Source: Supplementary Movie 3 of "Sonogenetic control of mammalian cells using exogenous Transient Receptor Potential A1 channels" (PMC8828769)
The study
The authors express candidate channel proteins, among them human TRPA1 (hsTRPA1), in HEK cells, cultured neurons and mouse motor cortex, and test whether this changes how the cells respond to short 7 MHz ultrasound pulses.

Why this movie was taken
It is part of the test in cultured neurons. Mouse embryonic cortical neurons, 10-11 days in vitro, were infected with AAV9 carrying Cre and Cre-dependent hsTRPA1; they also express the calcium sensor GCaMP6f. A control culture with Cre only is in a separate movie. One field is shown in false colour: blue is low GCaMP6f signal, red is high. A transducer below the coverslip gives a single 100 ms, 2.5 MPa pulse at t = 20 s. A label at top left reads "Pre-ultrasound" early and "Post-ultrasound" later. The yellow clock is in seconds and runs from 00:00 to 00:38. Scale bar 20 µm, according to the movie description.

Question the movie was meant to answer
Does the calcium signal in these neurons change around the ultrasound pulse, and if so in which cells, when and for how long?

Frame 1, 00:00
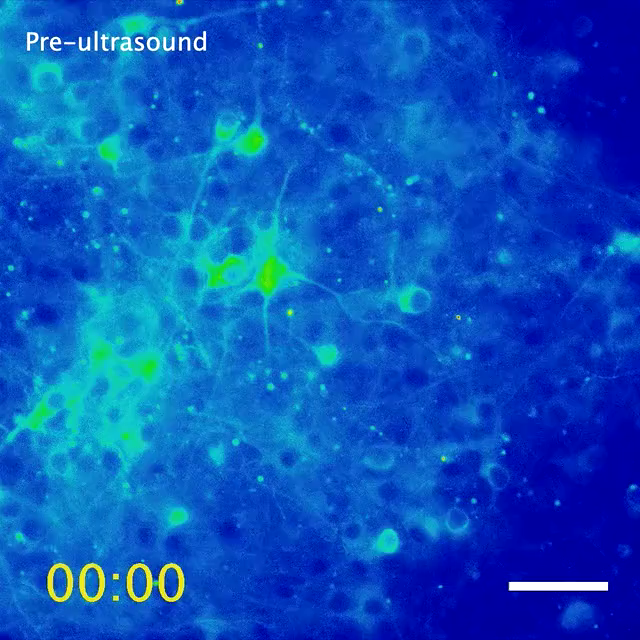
These are mouse cortical neurons that have wired themselves into a dense network after 10-11 days in culture. GCaMP6f brightens when it binds calcium. In neurons, cytosolic calcium is normally kept near 100 nM by pumps and exchangers, and it rises when spikes open voltage-gated calcium channels or glutamate opens synaptic receptors. The virus adds human TRPA1, a cation channel permeable to calcium and sodium. If ultrasound opens it, directly or through the membrane and cytoskeleton, calcium should enter and the depolarisation could trigger spikes, more calcium entry and spread through synapses. The movie cannot say which cells carry the channel, since only the sensor is visible.

Before the pulse, most of the network appears to be at low calcium: somata and the surrounding mesh of neurites are dim. Several cell bodies are faint rings around dark centres, as expected if the sensor is kept out of the nucleus. A few neurons, including a multipolar cell with clear dendrites and a cluster near it, are brighter. They may be spiking, hold higher resting calcium or simply express more sensor; one frame cannot separate these. The small bright dots are probably neurite swellings or debris. Each cell's own baseline is therefore the reference for any response.

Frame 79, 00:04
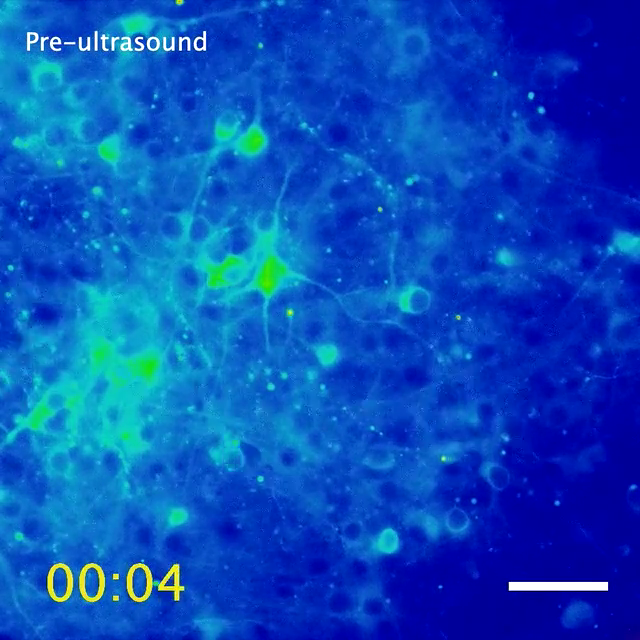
Until about 4.4 s the network rests without a visible calcium transient. Its signal only sinks slowly, by about 15% over the whole field and in all cells together. A Cre-only culture dims early in the same way, so mild bleaching is a likelier cause than clearance in particular neurons. The multipolar neuron and its bright neighbours follow this drift without the rise and decay expected from separate spike bursts. That makes high sensor expression or raised resting calcium the likelier reason they stand out, though steady firing is not excluded.

Within clock second 4 a few scattered neurons then brighten slightly: a previously faint soma toward the sparse edge of the culture, a cell below the central group that now shows as a ring around its nucleus, and some cells and neuropil elsewhere. The pulse is still more than 15 s away, so ultrasound cannot be the cause. This is probably the start of spontaneous activity, in which synaptic drive fires connected neurons together and voltage-gated channels admit calcium; dense cortical cultures shift to synchronous bursting from the second week in vitro (PMC8516856). The rise is small and only just visible, and compression may sharpen some outlines, so whether it is a network event depends on what follows.

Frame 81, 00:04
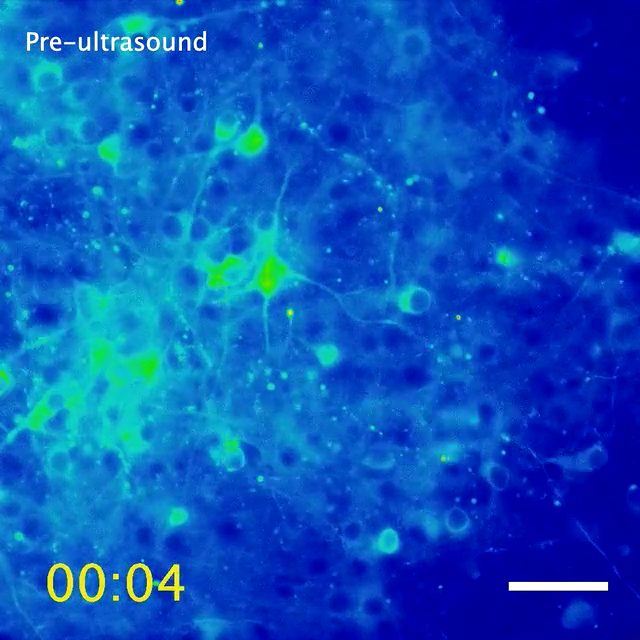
The spontaneous event is growing: within the same second more neurons gain calcium, still about 16 s before the pulse. The soma near the sparse edge brightens further, a cell at the opposite margin of the field appears, the cell below the central group strengthens, and a nearly invisible neuron at the culture's edge now shows its cell body and tapering process. These cells lie far apart and rise almost together, which favours synaptically driven firing over calcium diffusing from one source. This supports the earlier suggestion of a network burst, though only part of the network takes part: the upper bright pair and several ring-shaped cells barely change.

Thin neurites near the edge also become visible along much of their length. Spikes travelling along them and opening voltage-gated calcium channels could do this, although compression may have hidden such faint processes before. This unprompted activity means that a rise after the pulse will have to stand out from spontaneous firing.

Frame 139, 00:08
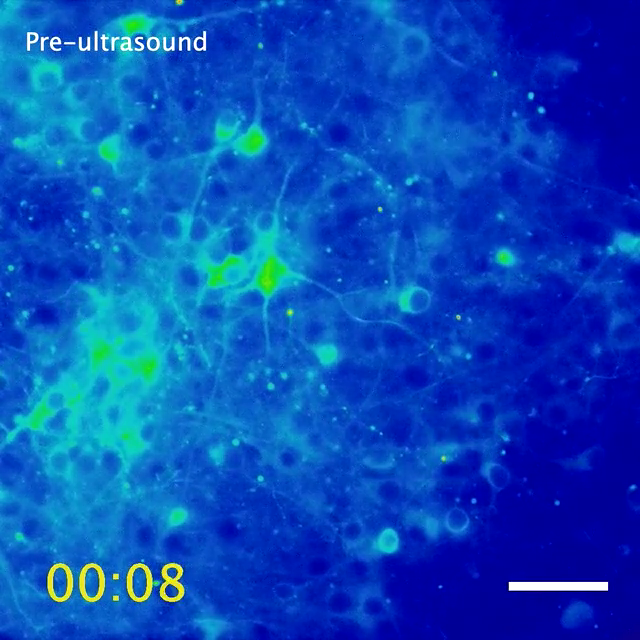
The spontaneous burst peaks at about 5 s and then dies away, so by 8 s most participating neurons are back near resting calcium. Two neighbouring somata near the sparse edge, the edge neuron with the tapering process, the cell below the central group and the one at the opposite margin all peak together. They then fade over roughly 1 to 3 s, and the thin edge neurites fade too. This fast shared rise and slower decay strengthens the case for a synaptically driven burst. Firing probably stopped, and pumps, exchangers and uptake into stores cleared the calcium, with GCaMP6f's own unbinding adding some lag.

A few neurons keep firing after the shared burst. One small soma toward the sparse side stays bright and gives several calcium peaks between 5 and 8 s. A soma in the dense group rises near 7 s and the upper-margin neuron rises modestly toward 8 s, while the burst's other members are fading. These staggered rises look like local activity rather than a second shared burst. The multipolar neuron and its neighbours barely change, consistent with high sensor expression or raised resting calcium. Without ultrasound, then, this culture produces brief, partial bursts that recover within seconds.

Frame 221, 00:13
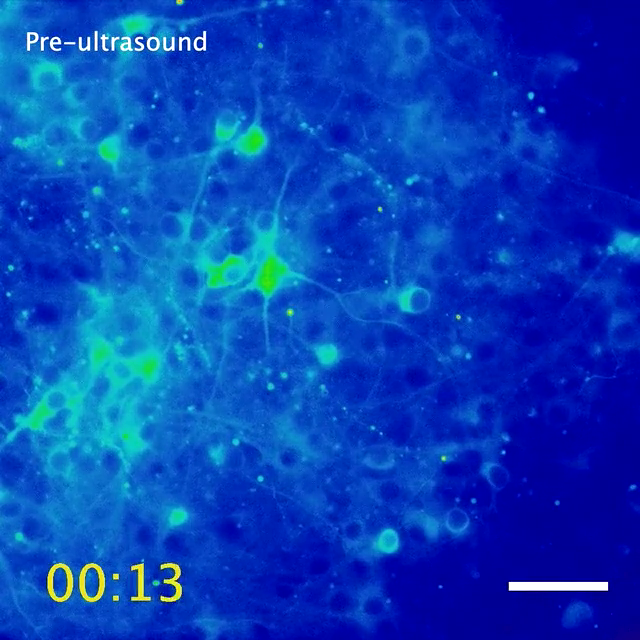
The network returns to rest and stays there, with no second burst between 8 and 13 s. The small soma that fired separately toward the sparse side loses its signal within about 1 to 2 s and is now barely distinguishable from the surrounding neuropil. Its firing has probably stopped, letting pumps and exchangers clear the calcium. Such a deep fall shows that its brightness came from activity, not from high sensor expression. The tapering edge neuron has also faded almost out of sight.

In the dense cell group at the opposite side, the haze of neurites and out-of-focus cells dims slightly and gradually, while its brightest somata change little. This may be residual calcium clearing from neurites after the burst, though mild bleaching of GCaMP6f could contribute. The multipolar neuron and its neighbours remain nearly steady, as before.

With about 7 s left before the pulse, the culture offers a quiet baseline, although its earlier burst shows that silence is not guaranteed.

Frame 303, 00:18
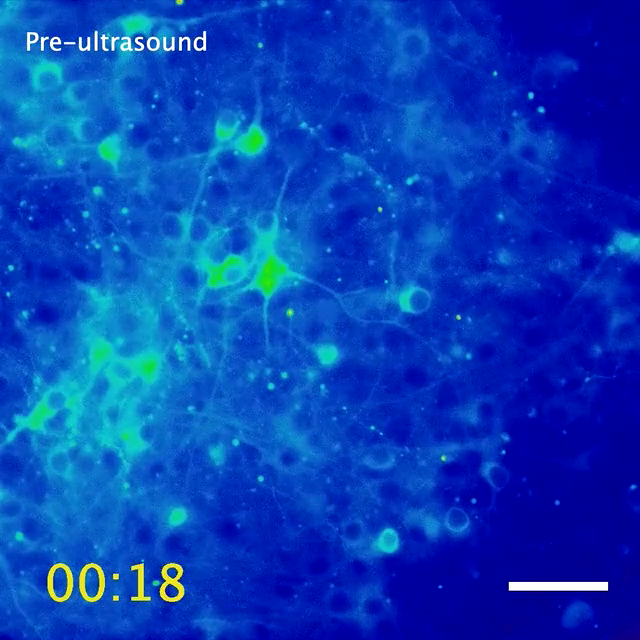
The network stays at rest from 13 to 18 s. No soma or neurite shows a calcium rise and decay, and the cells that joined the earlier burst remain near their baselines. Calcium entry and removal are therefore roughly balanced in each visible neuron. If TRPA1 is present in these cells, any spontaneous opening is too slight or too steady to produce visible transients. A constant leak matched by pumps would not show here.

The multipolar neuron, its neighbours and the dense cell group hold their signal, so the gradual dimming of the surrounding haze noted earlier has largely levelled off. That fits residual calcium clearing somewhat better than continuous bleaching, though the difference is small.

With about 2 s left, the culture has been mostly quiet for some 10 s. Because it burst once unprompted, the strongest evidence for an ultrasound effect would be a rise locked to the pulse that recruits neurons which sat out that burst.

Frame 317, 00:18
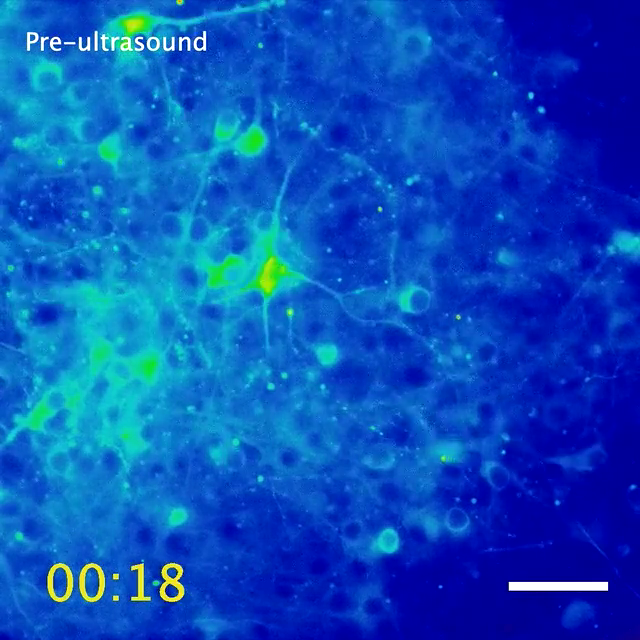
The network fires again on its own: a second burst starts abruptly, within a fraction of a second, after about 10 s of near quiet. The clock and label still place it before the pulse, so ultrasound is not the likely cause. Distant neurons gain calcium almost together, including one at the upper margin with its long process, the multipolar neuron, a soma toward the sparse edge and the tapering edge neuron. The surrounding neurite mesh and thin edge neurites brighten too, which fits spikes and synaptic drive opening calcium channels across connected cells.

The multipolar neuron sat out the first burst, so its rise shows that its sensor was not saturated and that burst membership varies. I should correct my earlier criterion: recruiting new cells is not, alone, strong evidence for ultrasound. The upper bright pair and several ring-shaped somata still barely change. If this burst persists, the pulse will reach an already active network, making the later response harder to attribute.

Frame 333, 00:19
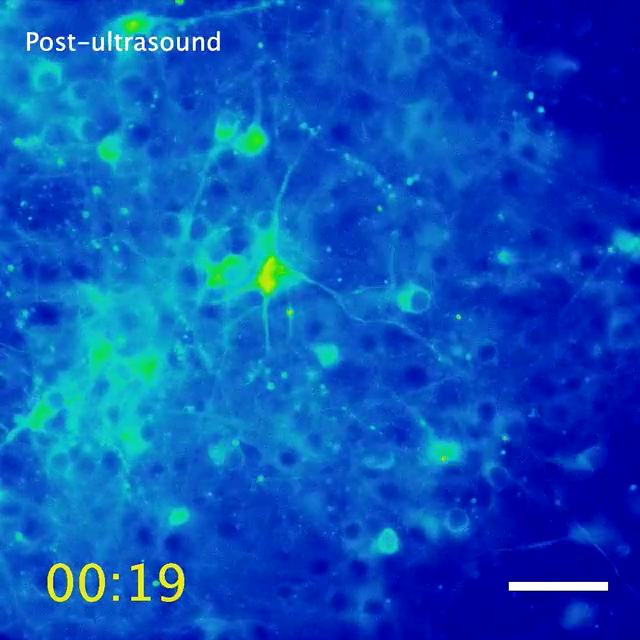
The second burst peaks at about 19.3 s and is already fading when the label switches to "Post-ultrasound". After the last note, the soma toward the sparse edge took on more calcium and its process lit up along its length; the tapering edge neuron, the thin edge neurites and a small soma farther along the edge rose with it. These cells, the upper-margin neuron and the neurite mesh then lose signal for about half a second while the label still reads "Pre-ultrasound", so the pulse did not start this decline. Firing is probably stopping while pumps and exchangers clear calcium. The multipolar neuron falls only slightly.

The label changes about 0.1 s before the clock reaches 20, which agrees with the stated pulse time. No soma clearly rises in this first labelled frame, but that is too early to rule out a response, since channel opening, spiking and GCaMP6f binding take time. Diffuse signal between cells turns slightly upward while small dots blur a little, so a slight focus movement at the pulse may contribute. Any response must be measured against falling calcium and possible post-burst refractoriness.

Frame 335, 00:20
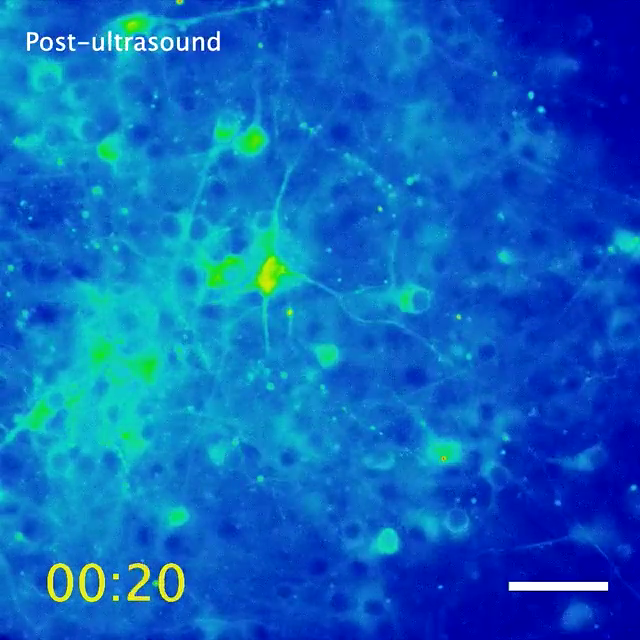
The decline of the second burst ends within about 0.2 s of the label change, and signal steps up almost evenly across the culture. Cell bodies, the dark gaps between them and the neuropil all gain, so that the field as a whole passes the level of the burst. Thin neurites have much membrane for little volume, so modest channel opening raises their calcium quickly, and the step could include the first TRPA1 opening or pulse-triggered synaptic activity in processes lying above and below the focus.

So even a step is weak evidence for calcium entry, however. In the companion Cre-only culture the background also steps up at the label change, without network firing, and fine detail stays slightly blurred here. A small focus movement or stray light at the pulse may therefore explain much of it. The soma near the sparse edge gains no more than its surroundings, no quiet soma switches on and the multipolar neuron barely changes. Other cultured cortical neurons begin their calcium response only about 0.2 s after ultrasound starts (PMC8789820), so a cellular response need not show yet.

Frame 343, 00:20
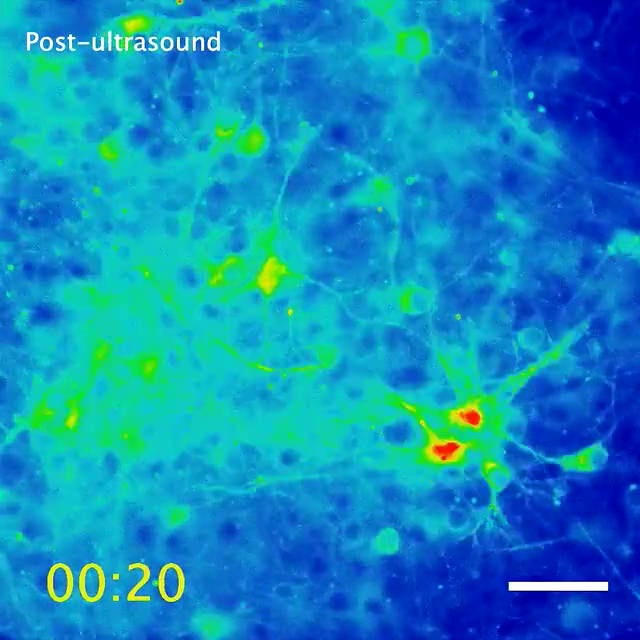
A strong calcium rise now sweeps the culture within half a second, the first clear cellular response after the "Post-ultrasound" label. The soma near the sparse edge leads, filling its process, and the tapering edge neuron rises with it, roughly 0.2 to 0.3 s after the label change. A large out-of-focus soma well away from them, between the multipolar neuron and the sparse edge, joins almost at once although it sat out both bursts. A nearly invisible neighbour of the first soma then switches on abruptly; both reach the top of the scale as thick dendrites and a branching cell beside them light up. The neuropil then brightens across the field, with a ring-shaped soma near the upper margin, while the multipolar neuron and upper bright pair change little.

About four fifths of the field has now risen by an amount that either burst produced in less than a tenth of it. That breadth, beginning just after a fading burst, favours TRPA1 depolarising some neurons, followed by spikes, voltage-gated calcium entry and synaptic recruitment. However, several first responders joined earlier bursts, so renewed spontaneous firing remains possible. In other cortical cultures electrically evoked bursts recruit the same leader sites as spontaneous ones (PMC5567348), so shared leaders do not exclude a pulse trigger.

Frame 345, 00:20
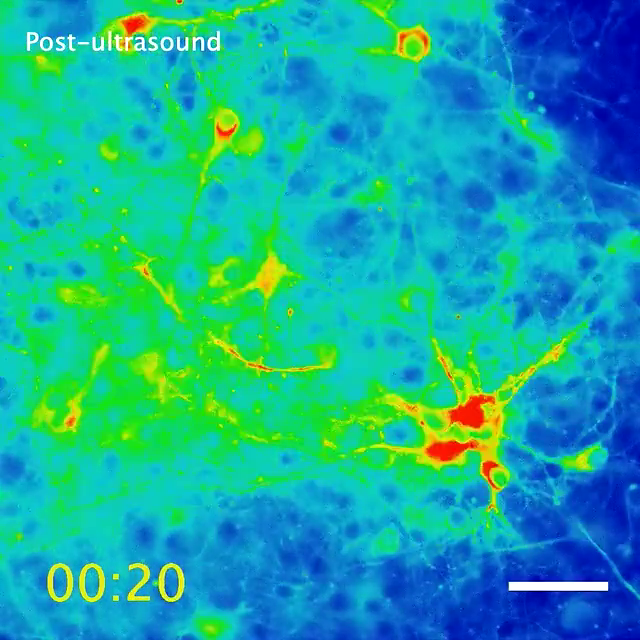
The calcium response now involves much of the network, still within the same clock second. More neurons far from the sparse-edge cluster join: the upper-margin neuron fills its long process, the ring-shaped soma near that margin rises steeply, and one of the upper bright pair switches on along with its process while its partner barely changes. My note that this pair hardly responds now holds for only one cell; the responder had sat out both bursts.

The sparse-edge cluster and the out-of-focus soma reach half their rise at about 20.4 s, and these later cells roughly 0.1 s afterwards. This order fits spikes and synapses recruiting neurons after an initial trigger at more than one place, though differing TRPA1 levels could also stagger direct responses. Dendrites load heavily: a curved one in the middle of the culture outshines its soma, probably because thin processes gain calcium quickly. In cultured hippocampal neurons depolarisation also raises calcium faster in dendrites than elsewhere in the cell (PMC9795003). The multipolar neuron rises modestly and some ring-shaped cells hardly at all. The breadth and size exceed both earlier bursts, strengthening but not proving an ultrasound effect.

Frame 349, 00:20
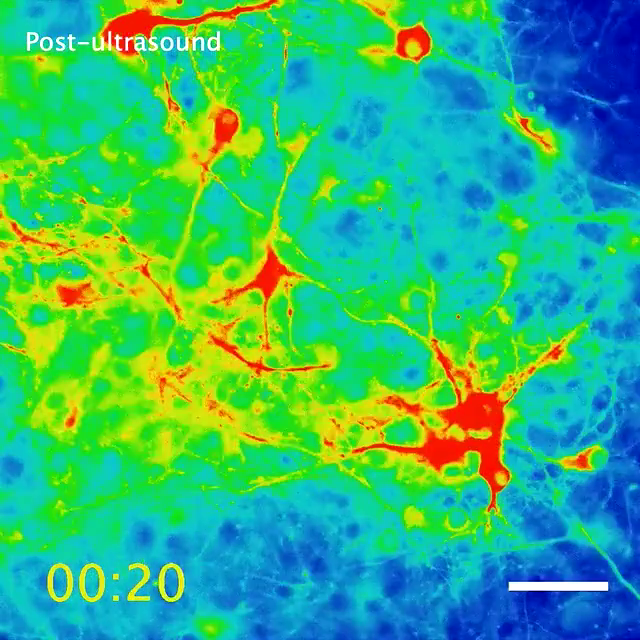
The response becomes a near-network-wide calcium surge, with the field-wide rise growing by about 60% in a quarter of a second. The multipolar neuron, which I said rose only modestly, now reaches the top of the scale and fills its dendrites. A meshwork of neurites in the dense group, only partly lit a moment ago, brightens with it. The upper-margin neuron, the ring-shaped soma near it and the responding member of the upper pair also reach or nearly reach the top. This is too fast and widespread for calcium diffusing between cells; spikes and synapses driving voltage-gated and NMDA-receptor entry fit better, perhaps on top of direct TRPA1 current.

The surge is selective: one ring-shaped cell near the sparse-edge cluster and the partner in the upper pair gain no more than the haze around them, and many cell-sized areas stay dark, probably lacking the sensor or sitting out of focus. Averaged over the field the rise is now about ten times that of either spontaneous burst. Still, the movie cannot separate direct channel opening from network recruitment, and saturated cells can no longer report further increases.

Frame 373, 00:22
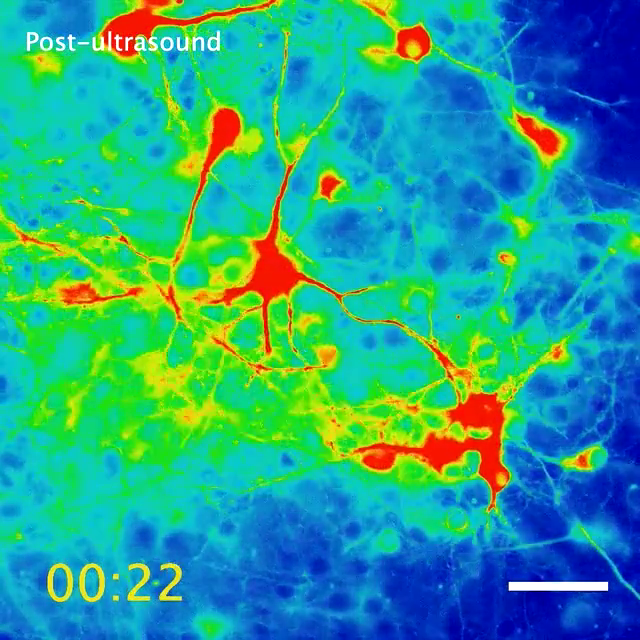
The response passes its peak in the neurites while calcium keeps building in many cell bodies. The neurite mesh of the dense group brightens further until about 21 s, then fades clearly by 22 s. Meanwhile the multipolar neuron fills its soma and its branches farther out, including the long one toward the sparse-edge cluster. A small soma above it, one at the upper sparse edge and another at the end of the cluster reach the top of the scale. The soma on the curved dendrite brightens well after the dendrite itself and begins to dim by 22 s.

Thin processes, with much membrane per volume, probably load and clear calcium quickly, whereas somata lag and hold it longer. Network firing is probably waning, and the saturated cells may be clearing slowly, still firing or still admitting calcium through TRPA1. Saturation hides any partial fall. The ring-shaped cells beside the multipolar neuron and near the cluster still barely respond, so even this strong event remains selective.

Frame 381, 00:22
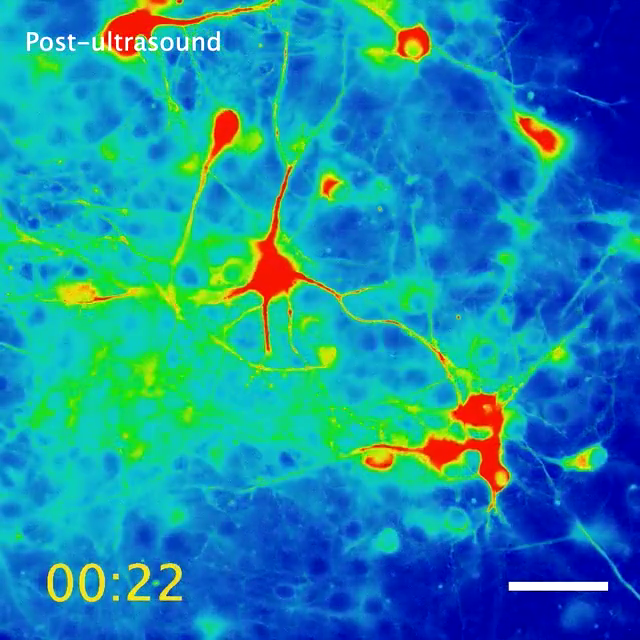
The network is clearing its calcium, and thin processes recover well before thick ones. Within this one clock second the neurite mesh of the dense group loses much of its signal, and so do the fine branches around the sparse-edge cluster. The curved dendrite, which had outshone its soma, fades to about the soma's level. The responding cell of the upper pair dims along its process while its soma stays at the top of the scale. This supports the surface-to-volume explanation: pumps and exchangers empty a thin neurite faster than a cell body.

Such a smooth, shared fall suggests that synchronised firing has largely stopped and that calcium entry into most neurites, including any through TRPA1, is now outpaced by removal. Somata are starting to follow: the elongated cell in the dense group drops below saturation, and the one at the end of the cluster dims over its centre. The multipolar neuron's soma and thick dendrites remain saturated, so ongoing entry there cannot be told from slow clearance.

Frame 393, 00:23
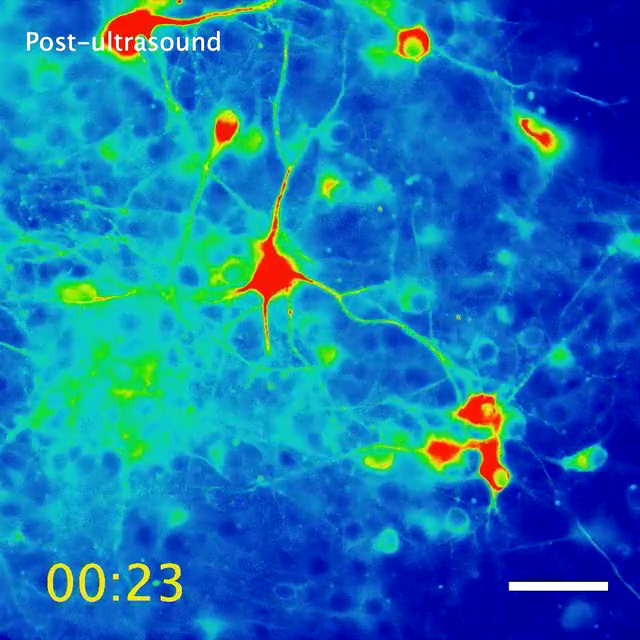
Calcium removal now reaches thicker dendrites and many cell bodies, with no sign of renewed firing. The multipolar neuron's long branch toward the sparse-edge cluster drops steadily from near the top of the scale to a moderate level, and its saturated zone shrinks back toward the soma. The curved dendrite and its soma fall together, the small soma above the multipolar neuron drops below saturation, and the responding upper-pair cell starts to dim in its soma after its process. Cells in the cluster separate again as their connecting processes and surrounding neuropil fade.

This smooth decline fits pumps and exchangers outpacing any remaining entry, so strong, sustained TRPA1 influx across the network looks unlikely. The multipolar soma and cluster cores are still saturated. They may have taken in more calcium or, especially the multipolar neuron with its bright baseline, express more sensor, which also buffers calcium and slows its fall. Persistent local entry in them remains possible.

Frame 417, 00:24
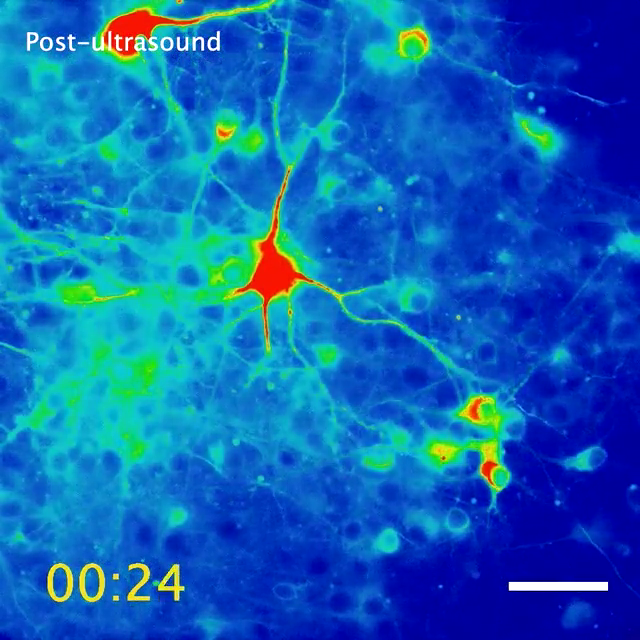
Part of the network fires again, weakly, while it is still recovering. From about 23.7 to 24.3 s the multipolar neuron's dendrites regain calcium around the soma and along its descending branch. The elongated cell in the dense group and many neurites around it rise with them, and the fall resumes within about half a second. Such a shared, brief rise fits spikes spreading through the multipolar cell's dendrites, with synapses coupling it to the dense group, better than a slow TRPA1 leak. What triggered it is not visible.

The sparse-edge cluster clears its calcium without joining, so the persistent entry I left open for its cores looks less likely. The soma that led the surge drops below saturation first, then the bridge between cells. The other two keep only shrinking saturated patches, and a dimmer centre, probably the sensor-poor nucleus, reappears in one. The responding upper-pair soma, the ring-shaped cell near the upper margin and the cell at the upper sparse edge fall alongside it, so the new firing is partial.

The multipolar cell and the upper-margin neuron stay saturated. In the multipolar cell renewed firing now adds to slow clearance as a reason for its lag. Recovery already outlasts the first spontaneous burst's 1 to 3 s, but a larger load alone could explain that.

